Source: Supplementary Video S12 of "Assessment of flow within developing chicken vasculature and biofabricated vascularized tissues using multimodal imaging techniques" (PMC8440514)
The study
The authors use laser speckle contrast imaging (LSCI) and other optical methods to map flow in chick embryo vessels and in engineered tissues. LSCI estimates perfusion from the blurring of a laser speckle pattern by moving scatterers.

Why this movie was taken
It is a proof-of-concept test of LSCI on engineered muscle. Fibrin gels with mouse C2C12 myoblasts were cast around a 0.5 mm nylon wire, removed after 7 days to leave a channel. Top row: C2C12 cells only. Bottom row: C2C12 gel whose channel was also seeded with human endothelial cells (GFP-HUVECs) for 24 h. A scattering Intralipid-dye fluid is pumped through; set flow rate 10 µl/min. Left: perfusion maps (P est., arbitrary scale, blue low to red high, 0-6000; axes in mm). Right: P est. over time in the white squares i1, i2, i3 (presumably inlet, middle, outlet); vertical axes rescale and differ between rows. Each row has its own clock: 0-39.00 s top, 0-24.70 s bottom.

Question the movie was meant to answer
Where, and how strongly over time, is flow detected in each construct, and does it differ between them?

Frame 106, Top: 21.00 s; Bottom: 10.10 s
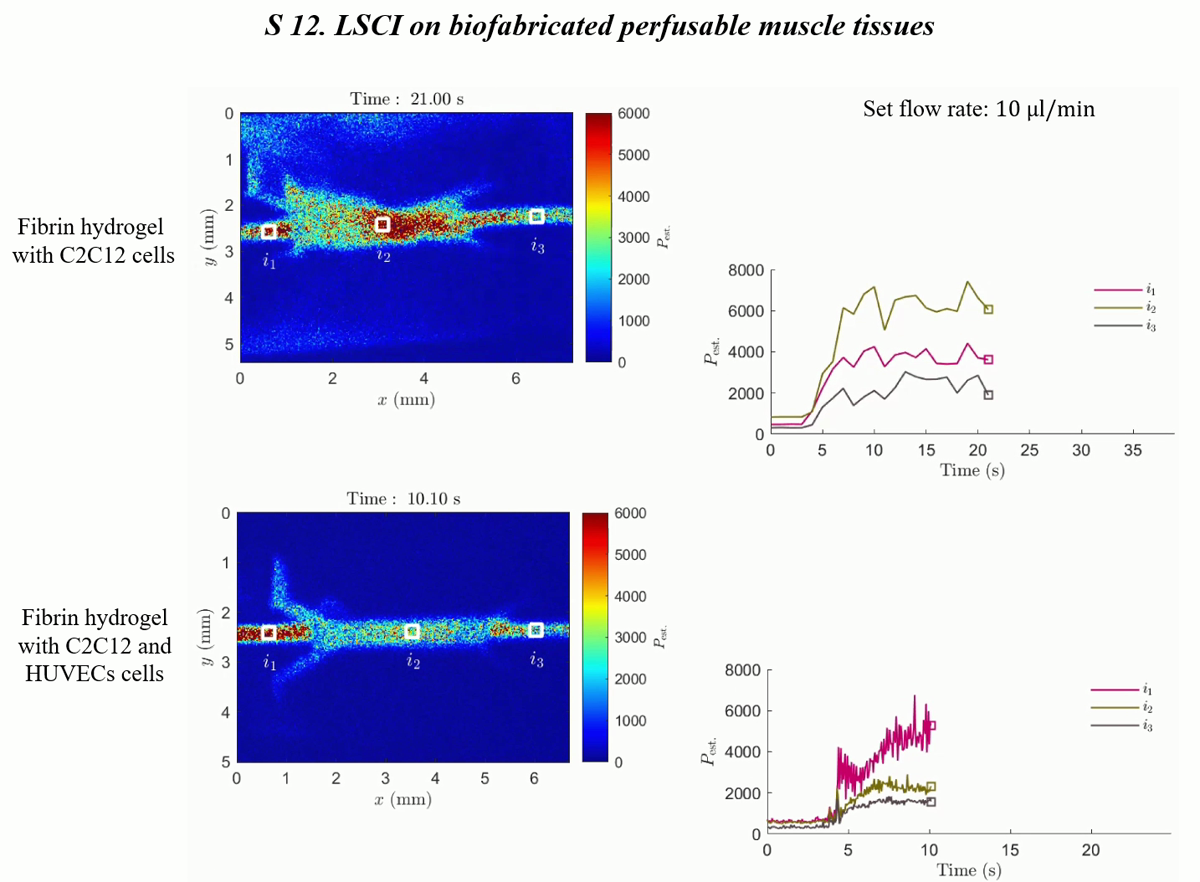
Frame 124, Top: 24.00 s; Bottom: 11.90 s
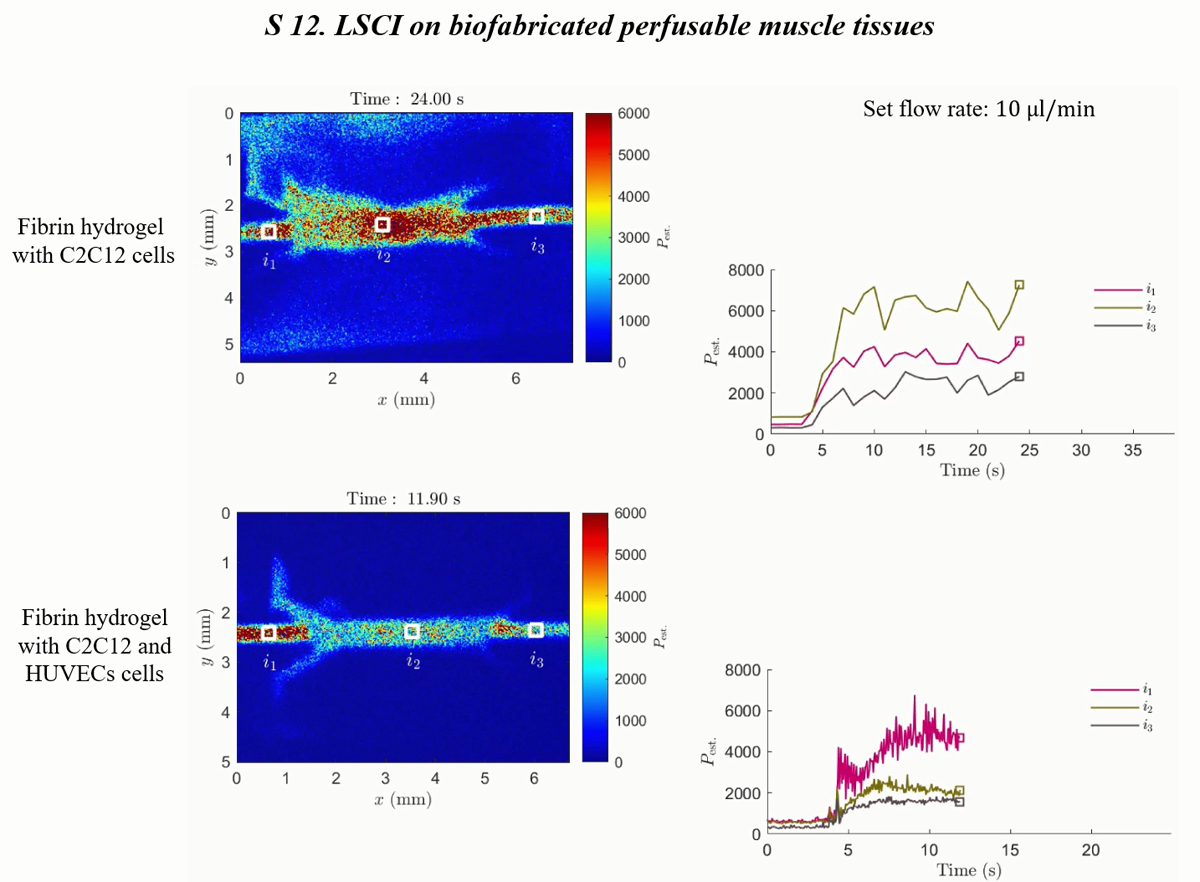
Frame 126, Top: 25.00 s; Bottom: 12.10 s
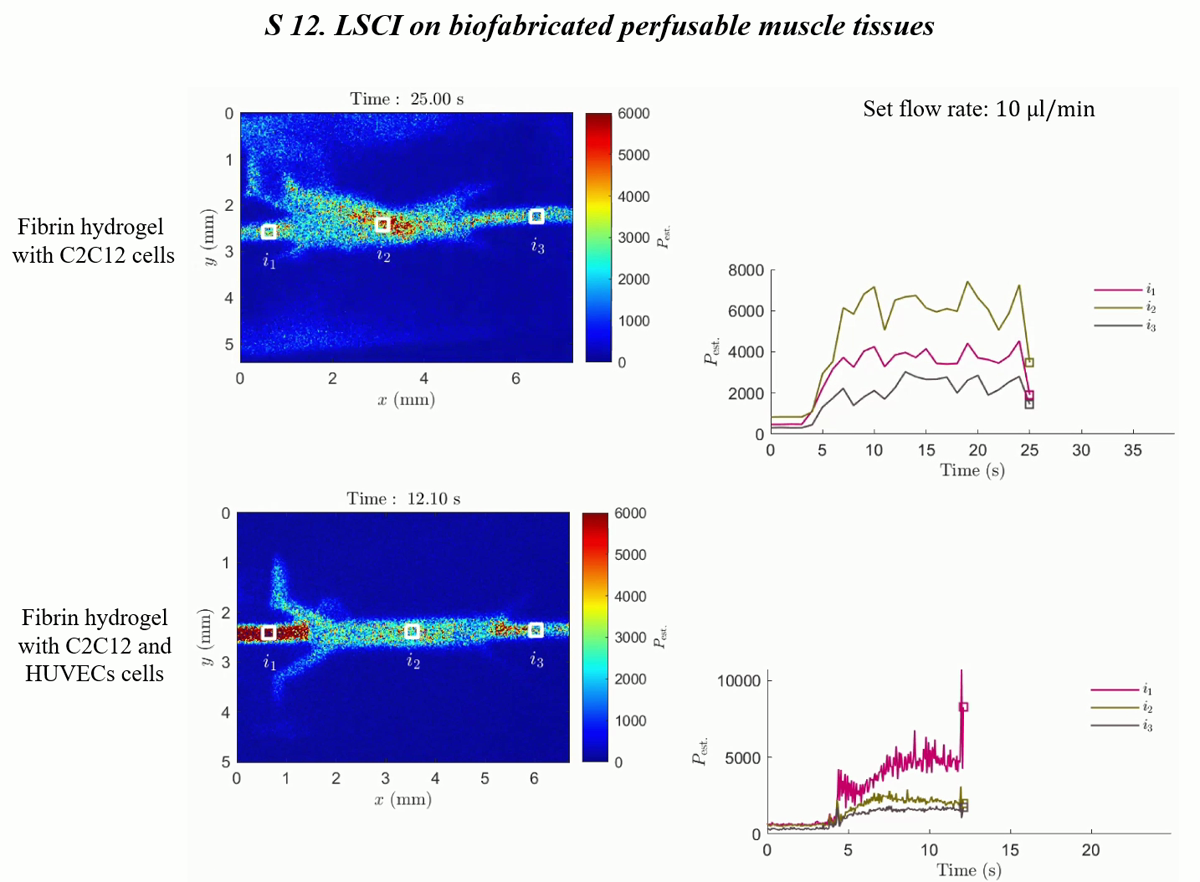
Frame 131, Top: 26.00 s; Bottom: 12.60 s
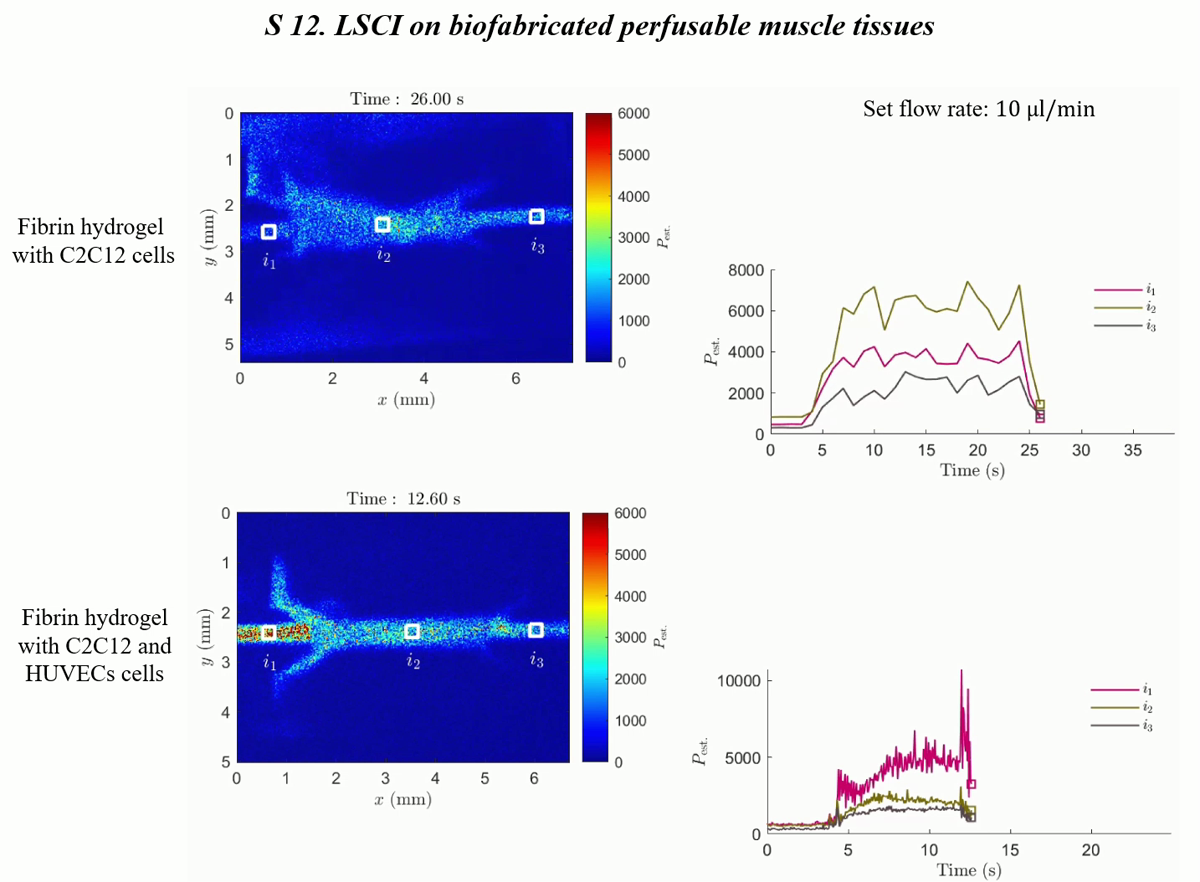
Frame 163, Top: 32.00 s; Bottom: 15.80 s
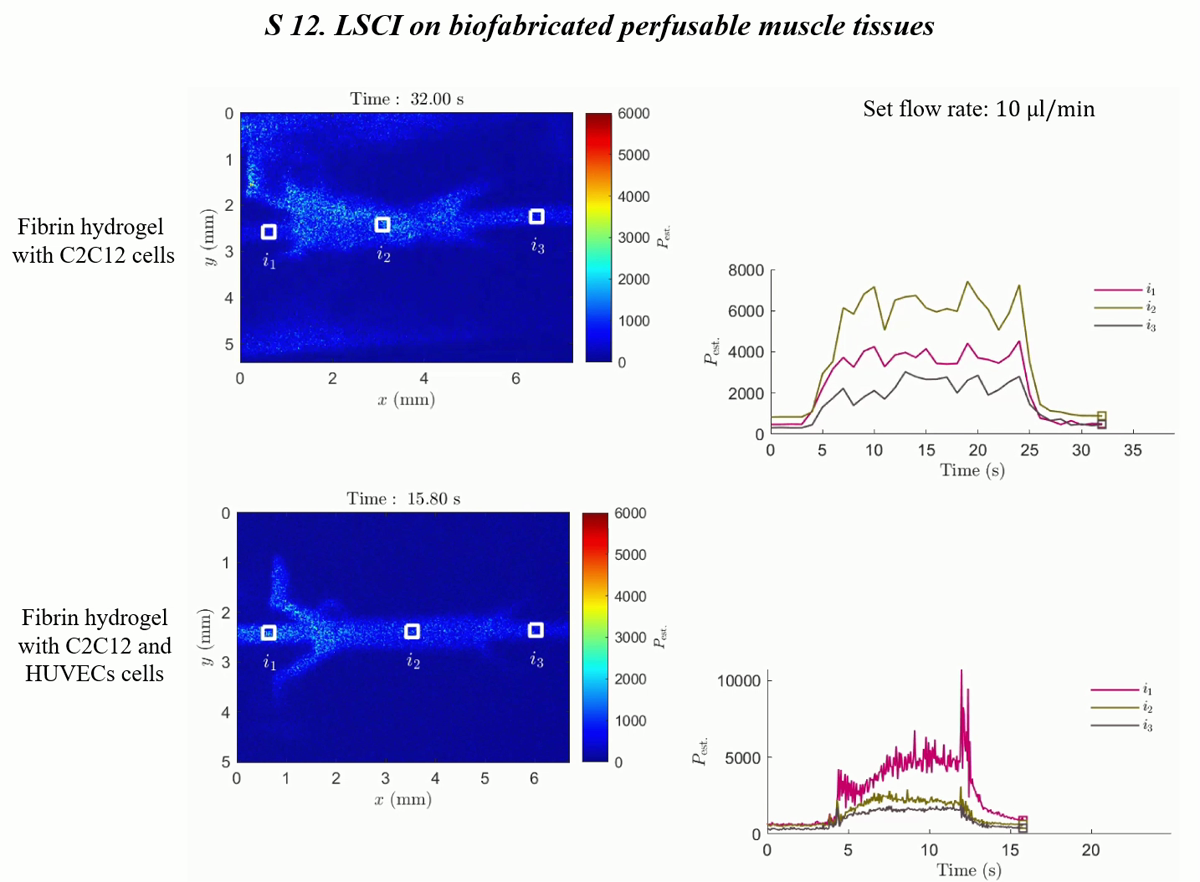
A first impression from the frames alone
At the end of pumping the inlet speeds up while the downstream lumen slows. Seen: i1 leaps to about 10,700 and again to about 9500, its highest values, while i2 and i3 fall at 12.0 s and sag overall to below plateau by 12.6 s. Then i1 decays over several seconds after i2 and i3 have nearly settled. Whole-gel jolts coincide with the spikes but cannot explain a downstream fall. Inference: fluid in the inlet tube may have been drawn back toward the pump or an opened connector as stretched fibrin and tubing discharged, so the endothelium-seeded lumen could see brief reversed flow. LSCI is blind to direction, so forward ejection into soft walls or tube motion is also possible. The C2C12-only construct shows no such surge, though its 1 s sampling could miss it.

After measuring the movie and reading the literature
Inlet signal jumps as downstream flow drops
In one engineered muscle channel, at the one apparent end of pumping, the flow signal in the feeding tube briefly about doubled while the signal along the channel and outlet dropped; stored pressure escaping is a plausible cause, but the method cannot show which way the fluid moved and tube movement is not ruled out.

Direction, line pressure and a record of what was done to the pump are the tests that would decide the cause. None can be run from this movie. What follows rests on one stop in one HUVEC-seeded construct.

A soft channel fed by a pump stores fluid under pressure, and how that store empties decides what lining cells would feel. Here the apparent end of pumping is not a simple decay. At 12.0 s the inlet trace jumps from about 4,700 to about 10,700, and at 12.4 s to about 9,500. In the first of these frames the middle lumen falls from 2160 to 1644 and the outlet from 1419 to 1012, about five standard deviations. Inlet up with downstream down occurs in 4 of 7 event frames and 0 of 39 plateau frames. The split is at the tube mouth: inlet, side clefts and gel up; lumen and outlet down.

Several measurements complicate this. i2 spikes up just before the fall. Downstream recovers fully at 12.1 s before dropping again. Still gel brightens 47-81% at the first peak, so the preparation was jolted.

Motion cannot explain the downstream fall: with the paper's Eq. 5 it raises downstream values at every static-light fraction tried. It may explain the inlet peak. At the stated rho of 0.85 an unchanged inlet would read only about 6,300-6,700, but at 0.7 it would read 16,000 or more. The inlet remains high at 12.1 s, when gel is nearly still, which argues against motion but does not exclude sliding of the tube.

Read as flow, the pattern fits pressure released upstream: a larger forward inflow staying in the lumen should raise outlet flow. A forward leak into the clefts fits too, since at 12.3 and 12.5 s they exceed what gel background predicts. Opposed values also occur at pump start, presumably forward flow. After the stop the inlet keeps 0.52 of its plateau excess when the middle keeps 0.30 and the outlet 0.42; backward drainage or a leak would both do that.

Fig. 7G plots both spikes, but the passages read do not discuss them. The nearest opened paper, PMC7281095, describes compliance keeping flow going after a pump is off; only the short opposed transient is left as new. The single C2C12-only stop shows no opposed change, but at one sample per second it could be missed.

Verdict: the observation is real and already plotted. The cause is probably ordinary stop or handling hydraulics; brief backward inlet flow leads at about 40%, unproven, and no endothelial role can be claimed.

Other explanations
(a) Forward surge or leak into the side clefts at the tube mouth, lowering lumen pressure: about 20%. For: clefts exceed the value predicted from gel background at 12.3 s (2.9 and 6.3 sd) and 12.5 s (3.2 and 4.1 sd), and at 12.0 s exceed the Eq. 5 motion estimate (1570 and 844 against about 1249 and 699); funnel and inlet decay slowest. Against: at 12.0 s clefts lie below the extrapolated background line (-9.2 and -2.8 sd); backward drainage through the mouth would also move cleft fluid.

(b) Inlet tube movement inflates the inlet reading, and downstream falls only because pumping was failing or stopped: about 30%. For: gel jolts at both main peaks; steep scale (4,800 to 10,700 is contrast 0.219 to 0.184); at rho 0.7 the jolt alone could exceed the peak; 0.55 px axial offset near the clefts at 12.0 s. Against: at the stated rho 0.85 the jolt gives only about 6,300-6,700; inlet stays high at 12.1 s when gel is near normal.

(c) Whole-gel motion alone: under 5%; it cannot lower downstream signal.

(d) Noise, clipping or colour-scale artefact: about 5%; the trace is unclipped, and opposed frames are 0 of 39 in plateau.

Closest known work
Nearest: PMC7281095 (passages opened): after a syringe pump is turned off, air compliance keeps blood moving. Same: slow post-stop decay from stored volume. What is left here: a short rise in inlet signal with a downstream fall, in one gel channel, direction unknown.

PMC10673418 (passages opened): compliant PDMS chips take longer to reach steady flow on a syringe pump. Differs: no speckle imaging or gel; no inlet surge in passages read.

PMC10112282 (passages opened): translation of a static object lowers speckle contrast. Same: explains the background jolts. Differs: no flow.

PMC12412620 (passages opened): soft alginate channels dilate with flow and contract under suction. Differs: no stop transient in passages read.

PMC7563590 (passages opened): simulated pressure deformation of gel channels; no stop event in passages read.

PMC8156646 (title and abstract opening only): retrograde perfusion of vessels and lungs.

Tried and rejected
- Reading inlet peak size from the maps: rejected, clipped at 6,000.
- Whole-gel motion as the cause of the downstream fall: rejected at rho 0.7, 0.85 and 0.95.
- Motion as the cause of the inlet peak: first rejected at rho 0.85, now left open because rho 0.7 reverses the answer.
- Displacement: whole-map registration passes its shift control and finds at most 0.25 px at the peaks; the cleft crop's 0.55 px axial offset may reflect brightening rather than movement, and that crop failed its vertical control.
- Direction from spatial pattern: not possible; at this flow (Reynolds number about 1 or less, my estimate) forward and backward look alike.
- High inlet with low lumen as proof of reversal: rejected, it also occurs at pump start.
- S7 as a stop control: no start or stop.
- Literature: seven searches found no report of this transient; absence there is not proof.

